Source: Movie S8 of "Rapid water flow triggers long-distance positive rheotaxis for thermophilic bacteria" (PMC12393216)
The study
The authors film Thermus thermophilus HB8, a rod-shaped bacterium without flagella, on glass at 70°C, and test how its type IV pili (thin filaments that extend and retract) and their motor proteins act in surface movement and in the response to water flow.

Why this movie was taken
It is part of the bead assay for pilus dynamics. Wild-type cells on a glow-discharged coverslip in a sealed chamber, in nutrient-free buffer, are given 200 nm fluorescent silica beads that can attach to the pili; the pili themselves are not labelled. Cell and beads are seen by dark-field microscopy with blue-light excitation, in greyscale. This movie concerns the lagging pole; a companion movie covers the leading pole. Triangles, where shown, are the authors' marks: orange for beads moving toward the pole, blue for away. Single panel; frames 0.1 s apart, printed clock 0.0 to 4.2 s; many file frames are repeats. Scale bar 3 µm.

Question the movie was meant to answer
Do beads near the lagging pole move relative to it, and if so in which direction and how fast?

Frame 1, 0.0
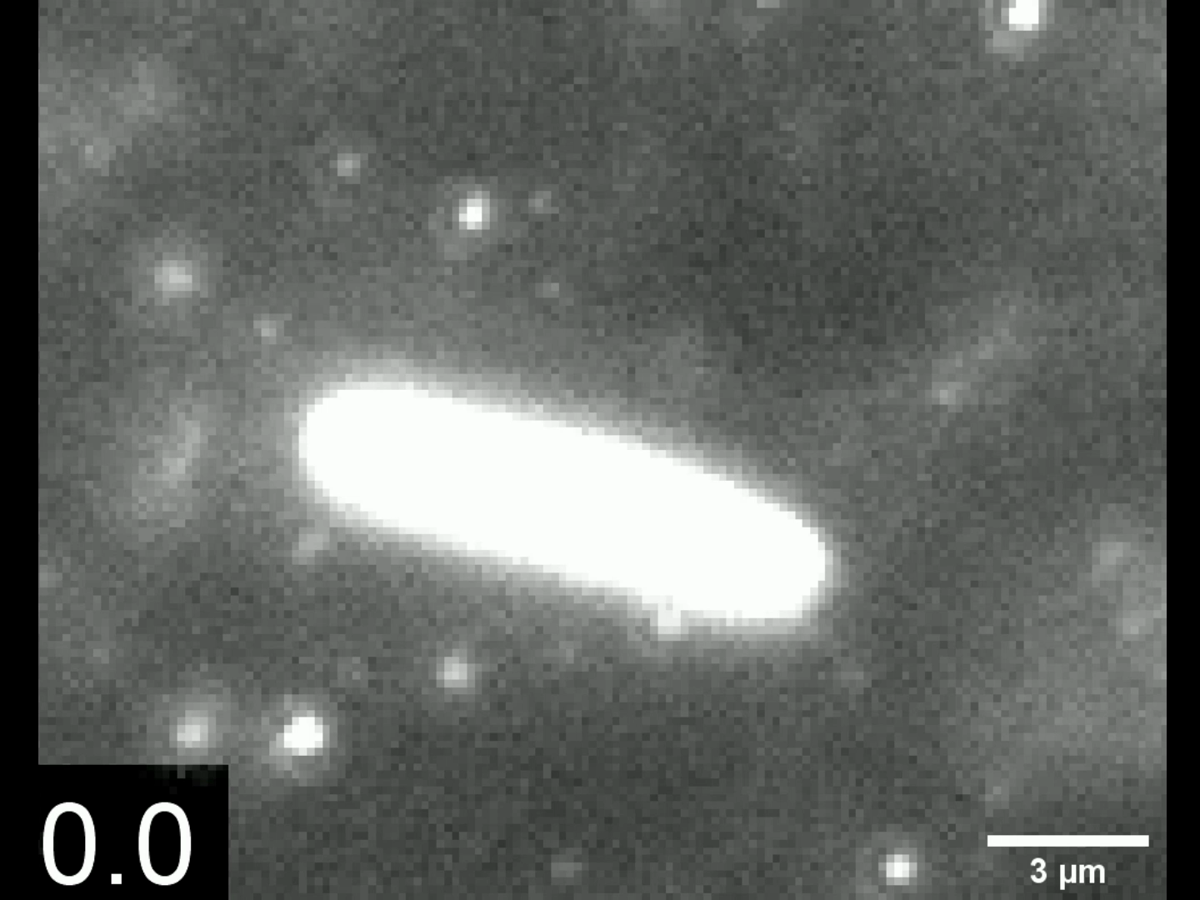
This *Thermus thermophilus* cell has no flagella and crawls on glass with type IV pili, thin filaments of pilin subunits assembled by machines in the envelope, which earlier work places mainly at the poles [PMC4463427]. The assembly ATPase, PilF in this species and PilB in many others, is thought to drive extension by adding subunits at the base, and PilT-type ATPases retraction by removing them; a retracting pilus whose far end grips the surface pulls the cell along [PMC12024867]. The pili are invisible here, so the silica beads report for them: a bead held by a retracting filament should approach the pole, and one on an extending filament should move away. The test is whether pili at the lagging pole are active too, although the cell advances the other way.

The rod is about 10 µm long and intact, its width exaggerated by saturated scattering. One bead touches its flank roughly 3 µm from one pole, and a fainter one lies beside the opposite pole. Others are scattered around; the sharp ones are probably stuck to the glass, since a free 200 nm bead at 70°C should diffuse about a micrometre within 0.1 s. One frame shows neither motion nor which pole lags. Because the cell may itself crawl, bead movement must be judged against both the pole and the glass-bound beads.

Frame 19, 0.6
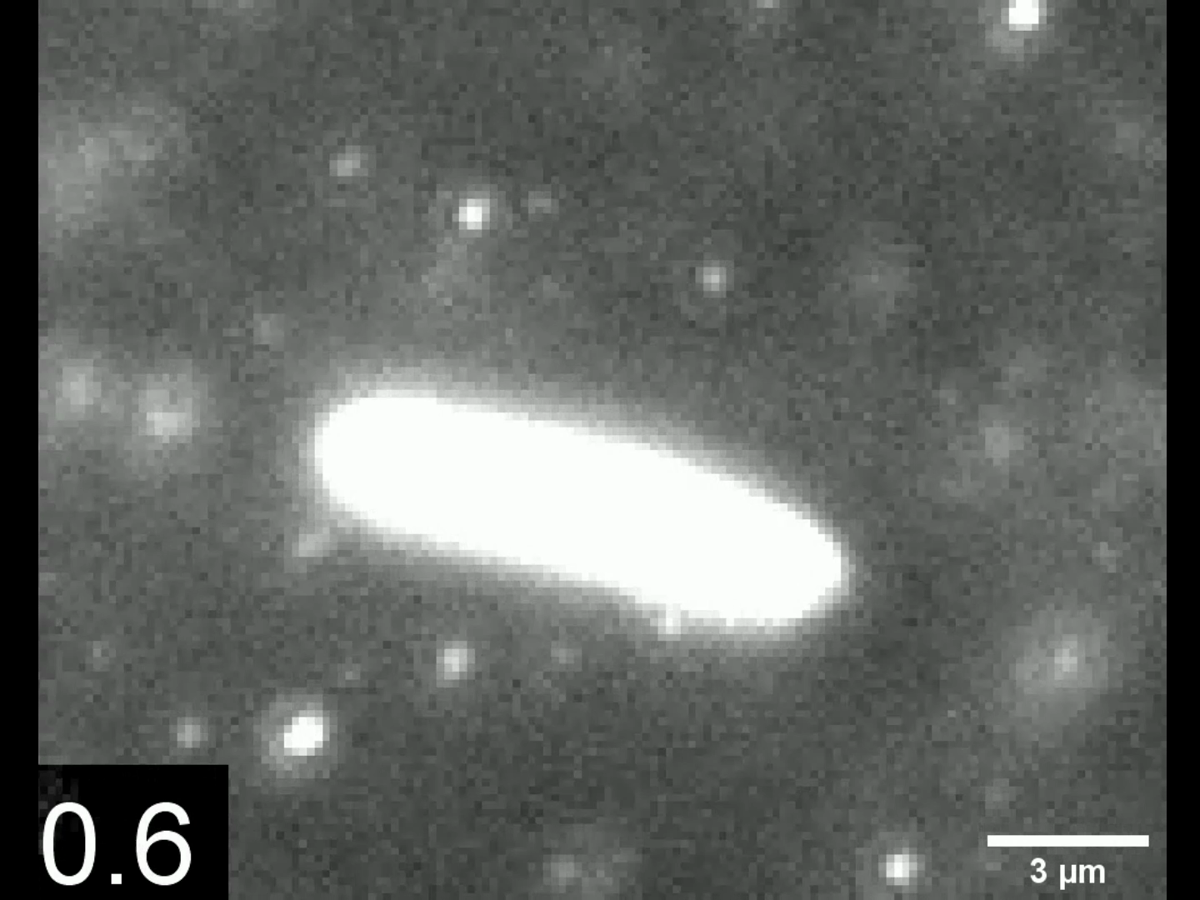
The cell is crawling along its long axis, toward the pole nearer the flank bead, which makes the opposite pole the lagging one. Both ends shift about 0.3 µm past the stationary glass-bound beads in 0.6 s, roughly 0.5 µm/s, in small steady steps rather than one jump. Since only the cell moves, stage drift is ruled out; retracting pili anchored ahead are probably pulling it, though none can be seen.

The bead at the flank and the faint one beside the lagging pole stay put while the cell slides past, so both are probably stuck to the glass, and the growing gap behind the lagging pole bead is no evidence of pilus extension. A blurred bead about 3 µm behind that pole is more interesting: it wanders but stays nearby, ending slightly closer. It could be tethered to a lagging-pole pilus, yet diffusion explains it equally well so far, so retraction there is not shown.

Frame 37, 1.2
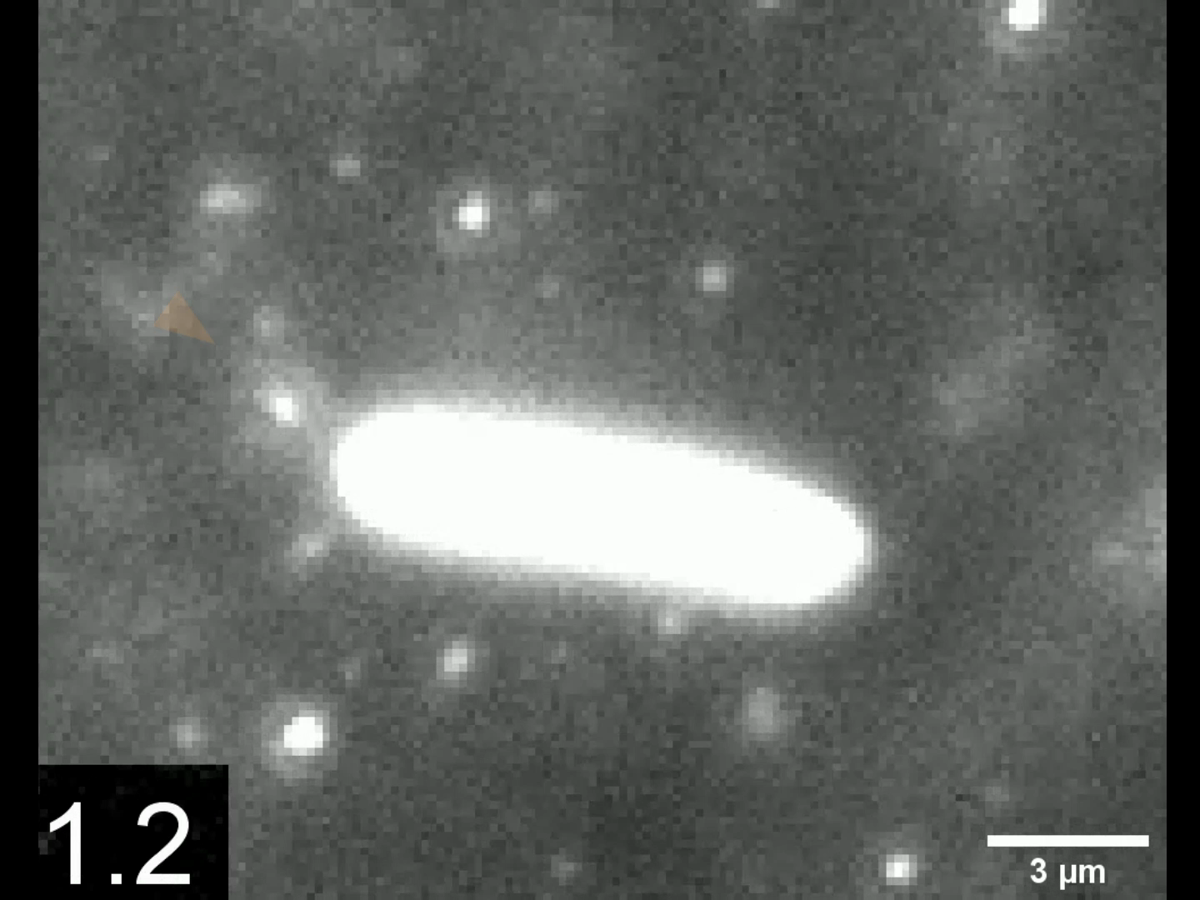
The lagging pole now shows the first evidence that its pili may be working. From clock 0.8, the bead marked by the authors sharpens and closes on this pole, from about 1.8 to 1.0 µm from the tip by 1.2, even though the pole is moving away. That averages roughly 2 µm/s relative to the cell. The approach is uneven: between 0.9 and 1.0 the bead swings about 1.5 µm sideways around the pole, as it might on a flexible tether shortened at its base. PilT-type retraction is therefore plausible, but such swings also change the projected distance, and diffusion is not excluded over four frames. Because the bead is smeared at 0.7, I cannot be sure it is the one followed earlier.

The cell meanwhile keeps crawling, about 0.4 µm in 0.6 s, and turns by about 5°, probably because leading pili pull off-axis. A pilus reeling in a loose bead at the rear would barely oppose this; only one gripping the glass would.

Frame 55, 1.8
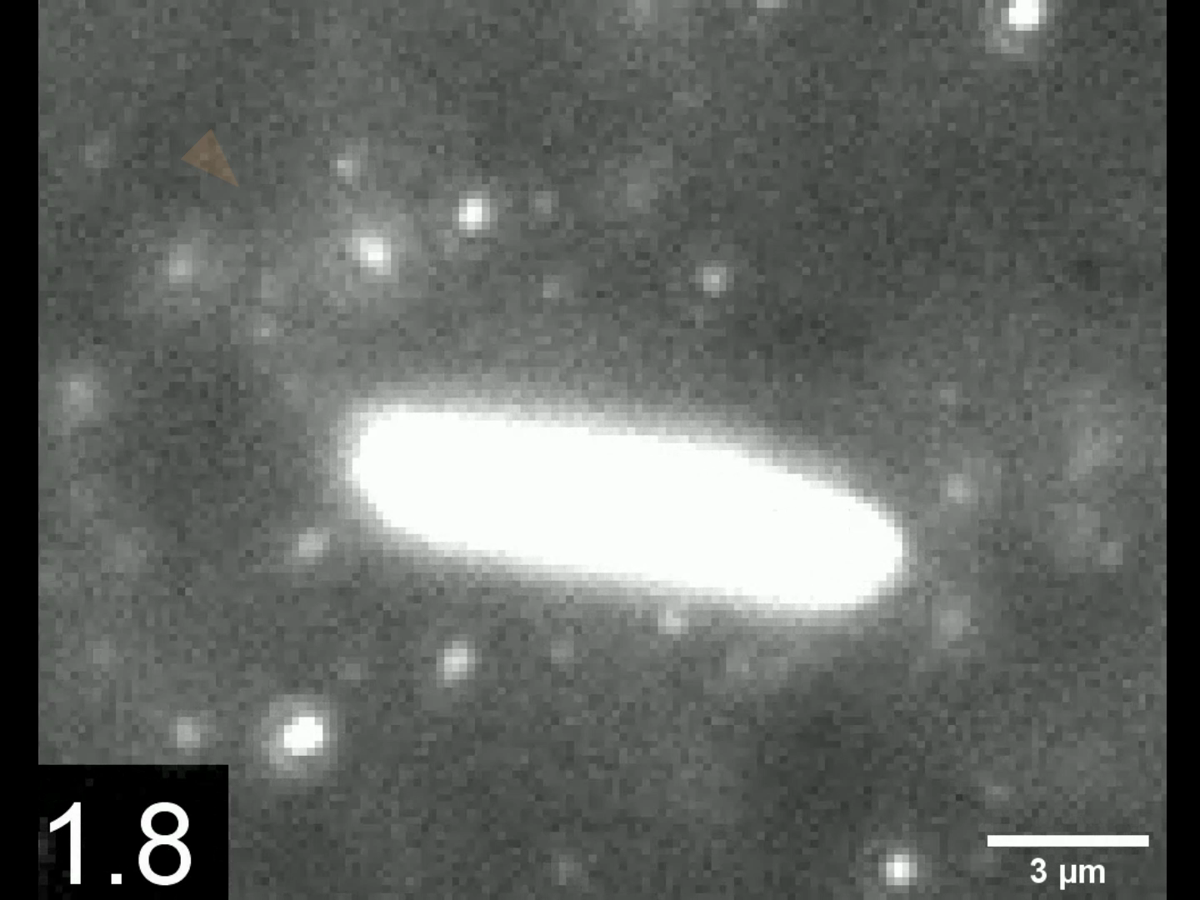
The lagging pole brings in its first bead. From about a micrometre away, that bead moves around the pole onto its shoulder and slows, its steps falling from about 0.7 to 0.3 µm per 0.1 s by 1.5. It stays against the pole through 1.6, becoming a bump on the cell outline, and after that I cannot separate it from the saturated cell. A freely diffusing bead should have wandered off, so this strengthens the case that a retracting pilus held it; the slowing probably means the filament was nearly all reeled in. It could now lie against the envelope or have let go unseen.

From 1.4 the authors mark a second bead. It closes from about 4.8 to 3.9 µm from the pole by 1.8, again a little over 2 µm/s, but jumps about 1.5 µm sideways between 1.6 and 1.7. Another pilus is plausible, though other beads wander nearby, so identity and diffusion remain concerns.

The leading pole meanwhile advances about 0.6 µm, somewhat faster than before, so neither apparent rear retraction visibly brakes the cell.

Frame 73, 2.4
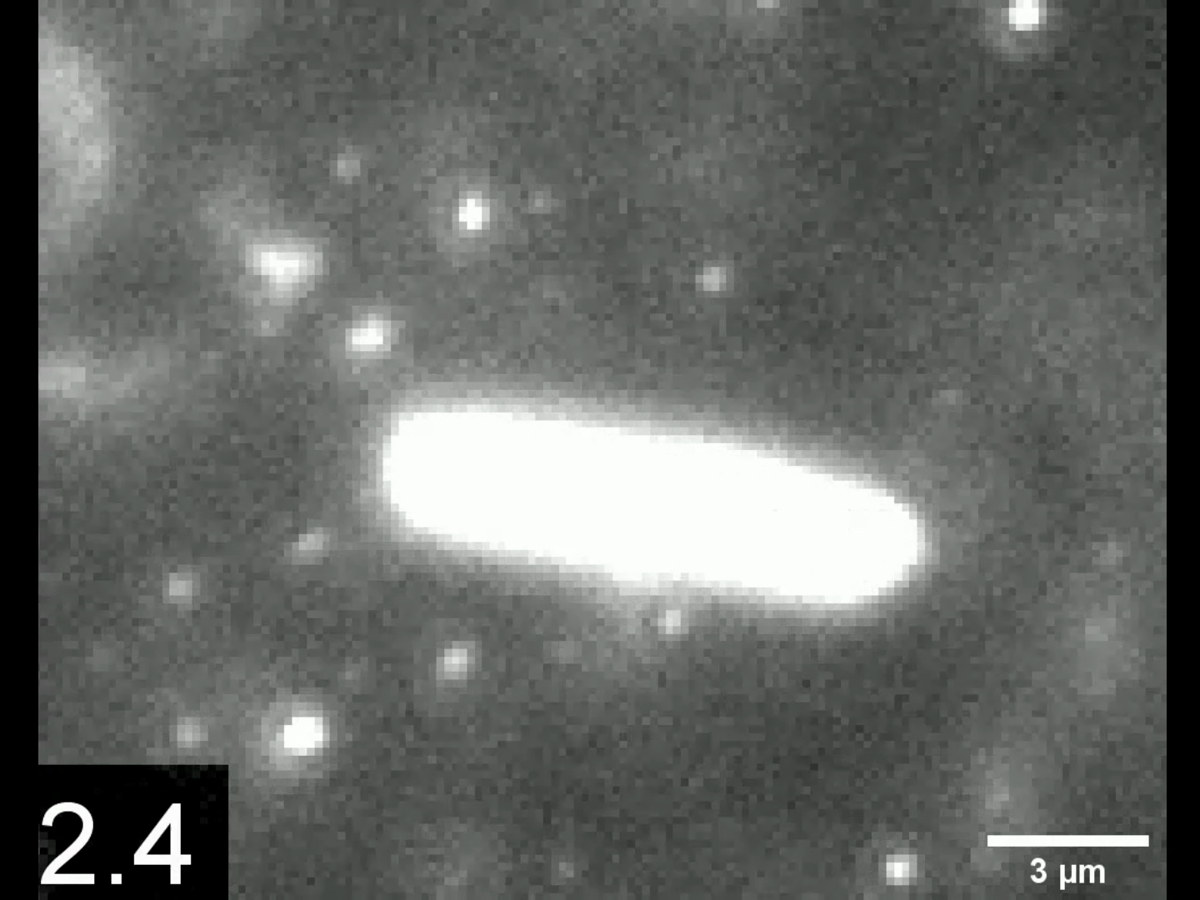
The leading pole now appears to reel in a bead too, so pili may be retracting at both ends of this cell at once. The newly marked bead starts about 1.5 µm from the leading tip and reaches the envelope by 2.1. It moves rearward nearly 1 µm past the glass in 0.3 s, while the cell itself nearly stalls, so the cell is not simply running into it. It lingers as a corner on the outline at 2.2, then is lost in the saturated cell.

At the lagging pole, what I take to be the second marked bead keeps approaching after its marker fades, from about 3.9 to 2.3 µm, averaging about 2.6 µm/s with a near-pause at 2.0–2.2 and less jumping than before. It never recedes measurably, which fits a tether better than free diffusion. A smeared bead nearby ends farther away, but its changing shape suggests free beads rather than pilus extension.

The cell advances only about 0.4 µm, almost none of it between 1.8 and 2.1, too brief a stall to link to the beads. If both poles are retracting, net travel probably depends on which pili grip the glass, not on which pole has active motors.

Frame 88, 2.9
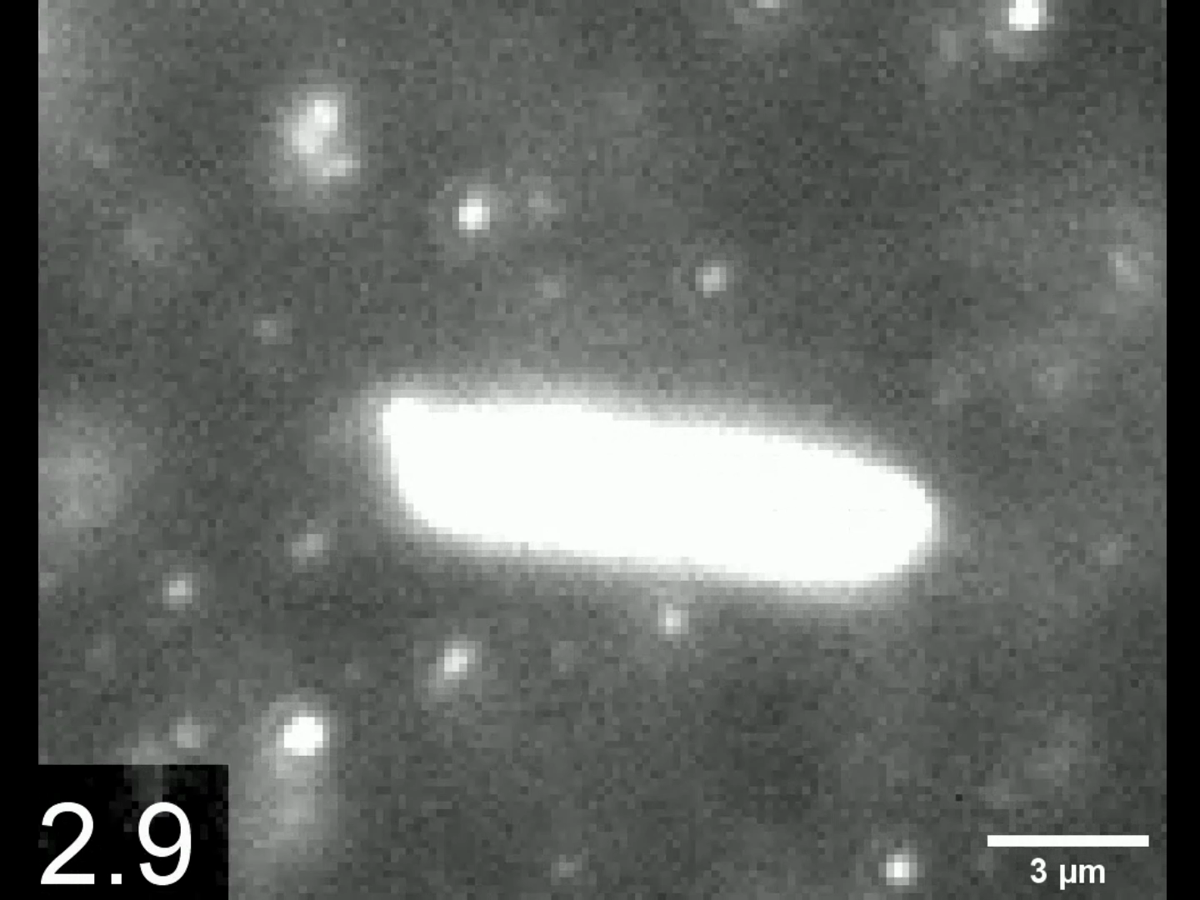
The lagging pole completes its second capture, the clearest sign of pilus retraction so far. The bead followed from before 2.4 comes from about 2.3 to 1.1 µm from the pole tip by 2.8, nearly 3 µm/s. By 2.9 it is a corner on the cell outline at the shoulder of the pole. It closes by about 0.4 µm per 0.1 s at first and about 0.2 µm near the envelope, without turning back, whereas a free bead should jump about a micrometre in random directions. That steadiness is what PilT-type motors removing pilin subunits at the filament base should produce, and it weakens my earlier diffusion concern for this bead. Arrival at the shoulder may mark the pilus base, but could also be chance.

A nearby cluster of beads meanwhile drifts about 2.5 µm in uneven steps of up to about 1.3 µm, turning back once and changing shape. It is probably free, so its receding is no evidence of pilus extension.

The cell still creeps forward, about 0.3 µm, while its leading end swings sideways by about 2°, perhaps through off-axis pulling by leading pili. Rear retraction again does not reverse it, as expected if the filament holds only a loose bead.

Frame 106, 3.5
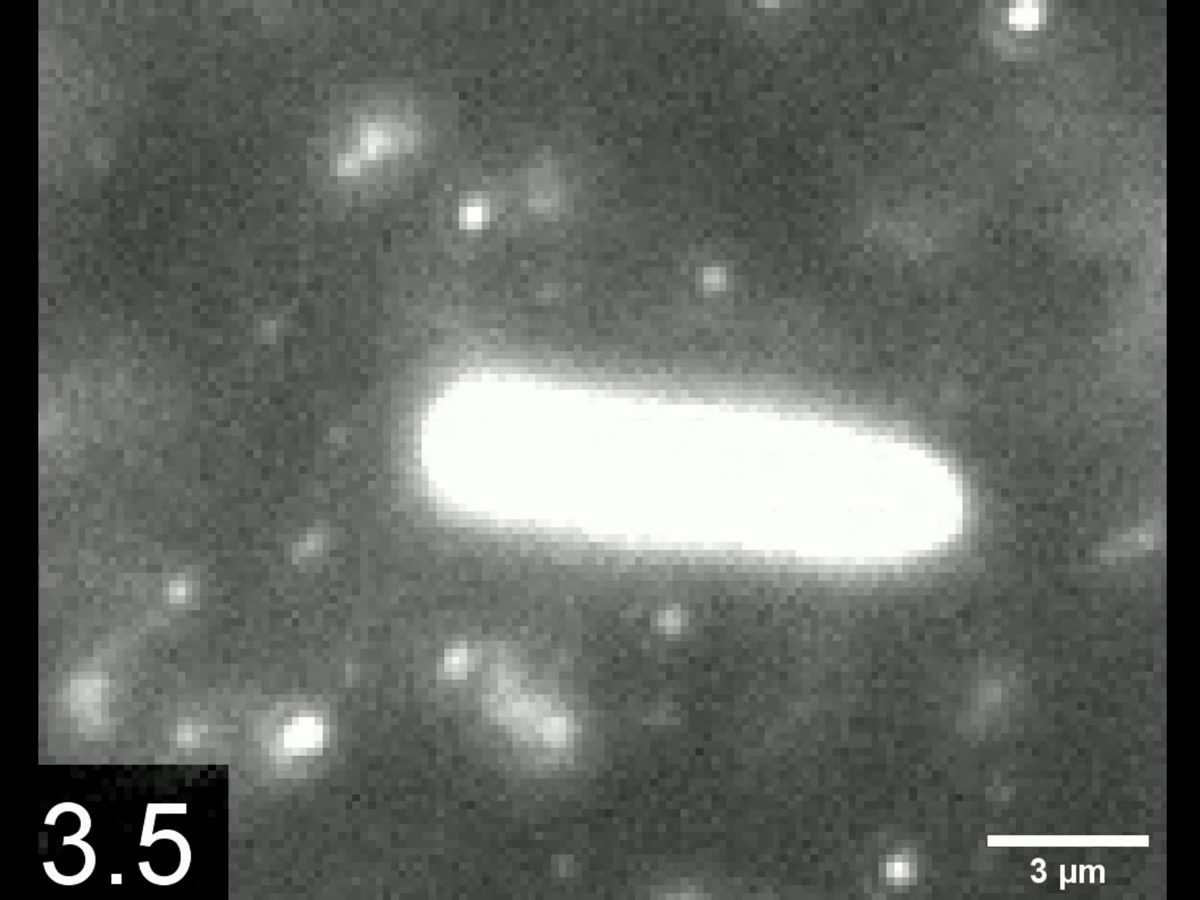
The lagging pole shows no new bead being drawn in, so its second capture seems to have run its course. The corner that bead made on the shoulder shrinks at 3.0 and is gone by 3.1, leaving a rounded pole. Probably the bead settled against the envelope or slipped behind the saturated cell, though it may have let go; no bead is seen leaving the pole, so pilus extension remains unshown. A slight bulge on the same shoulder at 3.4 could be this bead resurfacing or another passing by.

Bright clusters beside the rear flank change shape and position erratically, as free or loosely aggregated beads would, without closing on the pole.

The cell still crawls about 0.5 µm, and after 3.3 it also slides sideways by roughly 0.3–0.4 µm with both poles together, probably an oblique pull by several anchored pili rather than a turn about one. The flank bead stays fixed as a gap opens beside it, supporting the view that it is stuck to the glass. Crawling that continues without visible rear bead capture fits traction from glass-bound pili, probably leading ones.

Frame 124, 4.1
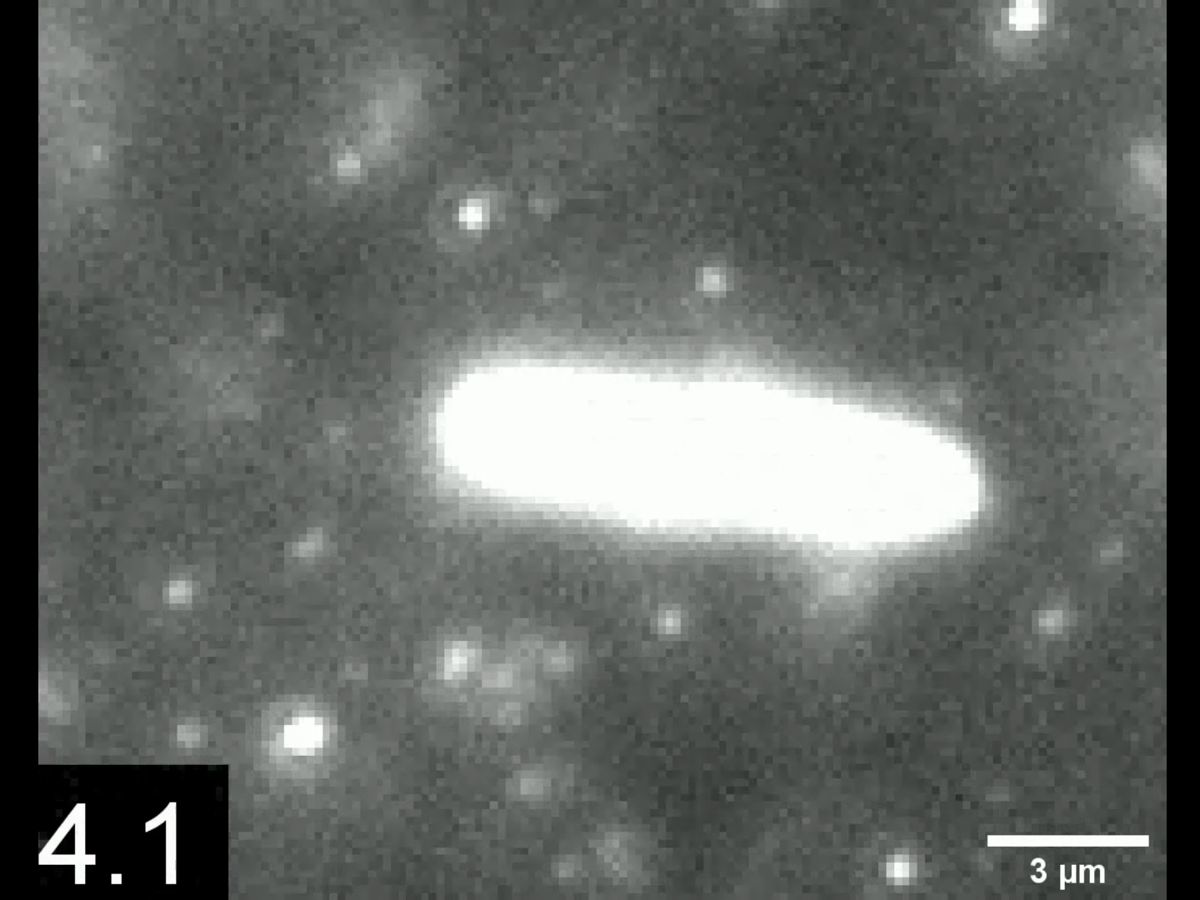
The cell keeps crawling, but the lagging pole shows no third clear retraction. Both poles advance about 0.3 µm past the glass-bound beads and shift sideways by a similar amount, without an obvious turn. That fits a net oblique pull from several anchored pili, though none is visible.

A bump emerges on the flank about 2 µm from the lagging tip at 3.6, lies nearer 3.5 µm at 3.7, and a bead-like knob stands near mid-cell at 4.0, leaving only a faint swelling at 4.1. This could be the captured bead, released and wandering along the envelope, or different free beads passing. Because the saturated cell hides the path, its departure from the pole does not show pilus extension. The blur near the leading pole's flank and the changing clusters behind look like free beads.

Overall, the lagging pole supports repeated inward movement at roughly 2–3 µm/s, best explained by pilus retraction and most convincing for the second bead, while outward movement remains unproven.

